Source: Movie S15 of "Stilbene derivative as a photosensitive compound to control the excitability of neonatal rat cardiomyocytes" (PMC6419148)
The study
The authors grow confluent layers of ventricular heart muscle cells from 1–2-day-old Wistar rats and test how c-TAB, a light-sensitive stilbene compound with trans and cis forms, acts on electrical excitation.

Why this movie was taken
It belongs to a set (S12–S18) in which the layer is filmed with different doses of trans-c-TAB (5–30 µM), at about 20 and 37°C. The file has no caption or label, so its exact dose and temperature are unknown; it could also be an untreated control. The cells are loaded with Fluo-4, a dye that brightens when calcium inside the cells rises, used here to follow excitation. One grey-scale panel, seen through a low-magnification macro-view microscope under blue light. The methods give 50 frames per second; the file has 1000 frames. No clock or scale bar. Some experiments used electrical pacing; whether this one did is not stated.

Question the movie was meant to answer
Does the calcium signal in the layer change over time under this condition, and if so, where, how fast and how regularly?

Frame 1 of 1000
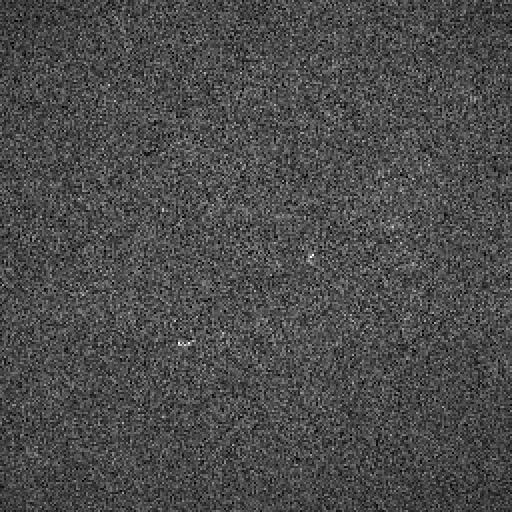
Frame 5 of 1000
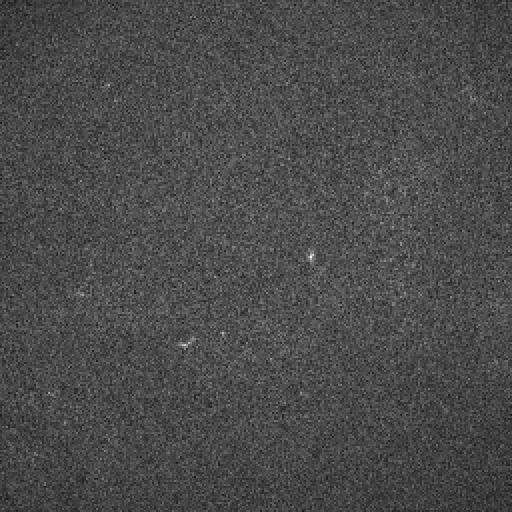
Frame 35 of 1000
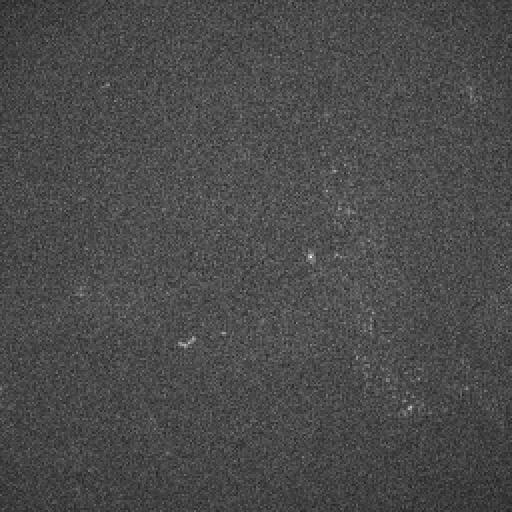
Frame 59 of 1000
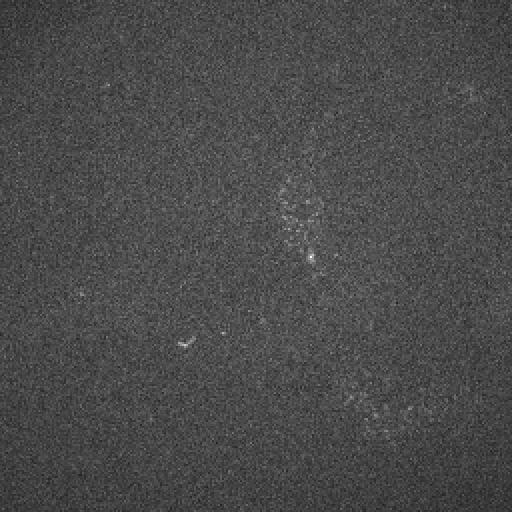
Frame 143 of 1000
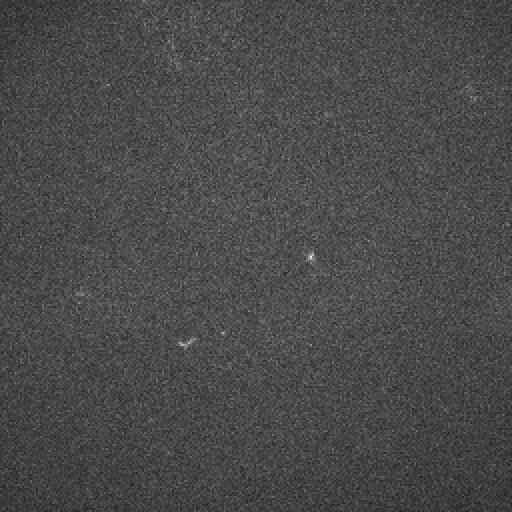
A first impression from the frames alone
Conduction alternates from one edge beat to the next, a period-2 pattern across the tissue. The notes call the interior irregular. Sorted by beat, however, it alternates. Upper-right activations stay local near frames 81 and 543, but conduct inward near 317 (front at 400-465) and 745 (arc at 770-803). Right-margin beats do the opposite: those near 219 and 699 build the long front and reach the lower left, while those near 463 and 897 conduct mainly through the lower right. Each right-margin beat that follows a conducting upper-right beat is the weak one. The lower left is active around frames 5, 407-465 and 884-929, about every second edge beat. Inference: two entry routes compete for the same slowly recovering centre, so one success makes the next input fail. A 2:1 block or alternans would look similar. Only about four beats are seen, so chance is not excluded.

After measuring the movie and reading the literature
Half of edge beats reach the lower-left cells
In a drug-slowed sheet of rat heart cells, waves ran along the edge on every beat but lit the lower-left part only on alternate beats (3 of 5), because fronts stopped at a narrow zone or never arrived; the rest of the sheet did not alternate cleanly.

The sheet, treated with 15 µM trans-c-TAB (supplement), is close to failing: narrow calcium fronts creep across it. What does not hold comes first. The sheet as a whole does not alternate. Its centre fires at 63, 307, 415 and 783, so two right-margin waves in a row reach it. The upper-right route conducts inward alone on one of four beats, and the '463 right-margin beat' lies on the track of that wave. The test that would decide cause, pacing each route separately under voltage dye, cannot be run on this film.

What holds is a smaller pattern. The rim fires on every beat. The lower-left corner fires on three of five, yes-no-yes-no-yes, with skipped beats at noise. In that quadrant 582 of 613 scorable pixels show only the doubled interval; over the whole field 717 of 2,087 do. Fronts die at a narrow line below the centre: four arrive, two cross. A coin would give perfect alternation in 2 of 32 runs of five, so exact 2:1 is suggestive only.

The two skipped beats have different histories. In beat 0 a front arrives and stops. In the other, a wave descending from the upper right takes the centre early, stops at the same line, and the next crossing never comes. So the reader's competition idea fits one skip of two. As a general mechanism it is weak: upper right leads right margin by 94-112 frames on all four beats, as points on one edge rhythm would, and the centre can refire after 108 frames.

The dose series helps. Activity maps match at zero shift in all ten pairs among S12, S14, S15, S16 and S17, so these are one dish; S18 does not match. At 20 µM the centre goes yes-no-yes-yes-no; at 25 µM it is reached on none of four. I first read the control and 10 µM rims as 2:1 as well. A locking test went against that: rim phase drifts, while interior sites stay locked. Strict alternation repeats in none of five movies; inward failure repeats in two.

Best explanation, about 65%: intermittent block at weak zones when excitability is low, in S15 giving a local 2:1 response. Slow recovery fits three arrivals at the line (about 240 and 368 frames pass, 108 fails) but is inferred. Off-field re-entry is not excluded.

The paper plots only speed (Fig 5). Intermittent and 2:1 block in cultured heart sheets is known (PMC6610482), so this is a new example of a known kind. The least ordinary hint, the fast region moving from interior to rim between 10 and 15 µM, comes from one dish.

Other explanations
1. Two routes competing for one slowly recovering centre (the reader): 0.15 as the general mechanism. For: in 1 of 2 skipped beats the descending upper-right wave took the centre (415) and right margin (419-463) first, and the next crossing is missing. Against: the other skip (beat 0) has no upper-right capture; S16's skip has no descending wave visible; the centre can refire after 108 frames; fixed lag in 4 of 4 beats. Needed test, pacing the two routes separately, cannot be run on this film.
2. Re-entry off the field, giving a long return path: 0.15. For: fronts curl and one wave descends after a leftward wave. Against: no closed loop in view. Could coexist as the edge driver.
3. Irregular block that looks alternating by chance: 0.2 (overlaps with the best explanation, which does not need exact 2:1). For: 5 lower-left opportunities only; S16 not alternating.
4. Calcium alternans with 1:1 excitation: under 0.05; lower-left signal on skipped beats is at noise and fronts stop at a line. Dye cannot exclude electrical activity without calcium.
5. Artefact: under 0.02 (5 against 6,436 events; moving fronts).

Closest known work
Nearest opened: PMC6610482 (keyword passages). Paced human iPSC atrial-like sheets with a narrow-to-wide isthmus show intermittent regional block and 2:1 block at high rates. Same: rate-dependent local block with some beats lost beyond a weak zone. Differs: human cells, designed geometry, pacing, voltage mapping, no c-TAB. Left as new: the same kind of failure, unpaced as far as known, in one rat dish under c-TAB.
PMC11351629 (keyword passages): Fluo-4 rat sheets slow, then show spiral waves and several wavelets with wave breaks as osmolality falls, attributed to local heterogeneity without specific pacing. Same: cells, dye, breakup when conduction is impaired. Differs: cause; no 2:1 passage found.
PMC4807758 (keyword passages): azoTAB lowers Na current and the conduction safety factor in these cells; no 2:1 passage found.
PMC4452796 and PMC5644204 (keyword): rat monolayers with re-entry or heterogeneous slowing; no 2:1 passage found.
PMC3817246 (search opening only): simulated source-sink variation causing slowing and block.

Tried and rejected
Strict period 2 across the sheet: rejected (centre, bottom front, S16). Opposite-phase alternation of the two routes: rejected; 1 of 4 independent upper-right conductions. 'True 2:1 borders already in control and 10 µM': my earlier reading, withdrawn. Rim intervals in S12 (97-109) are not twice the centre's (112.5) and phase drifts; in S14 Rlow, UR and RU skip irregularly (1, 2 or 3 centre cycles), and only Rmid gives 2 every time, 7 events against 14 centre beats, with phase R 0.37. '52% of the sheet at 430-495' from autocorrelation: overstated; by events it is 717 of 2,087 pixels. Threshold event count on S12/S14: failed on near-continuous activity, replaced by detrended peaks, which recover locked sites at R 0.92-0.99. Mean-image registration was inconclusive; replaced by activity-map correlation against all shifts, which matches S12-S17 but not S18. Ten searches found no c-TAB or azoTAB map of this kind.

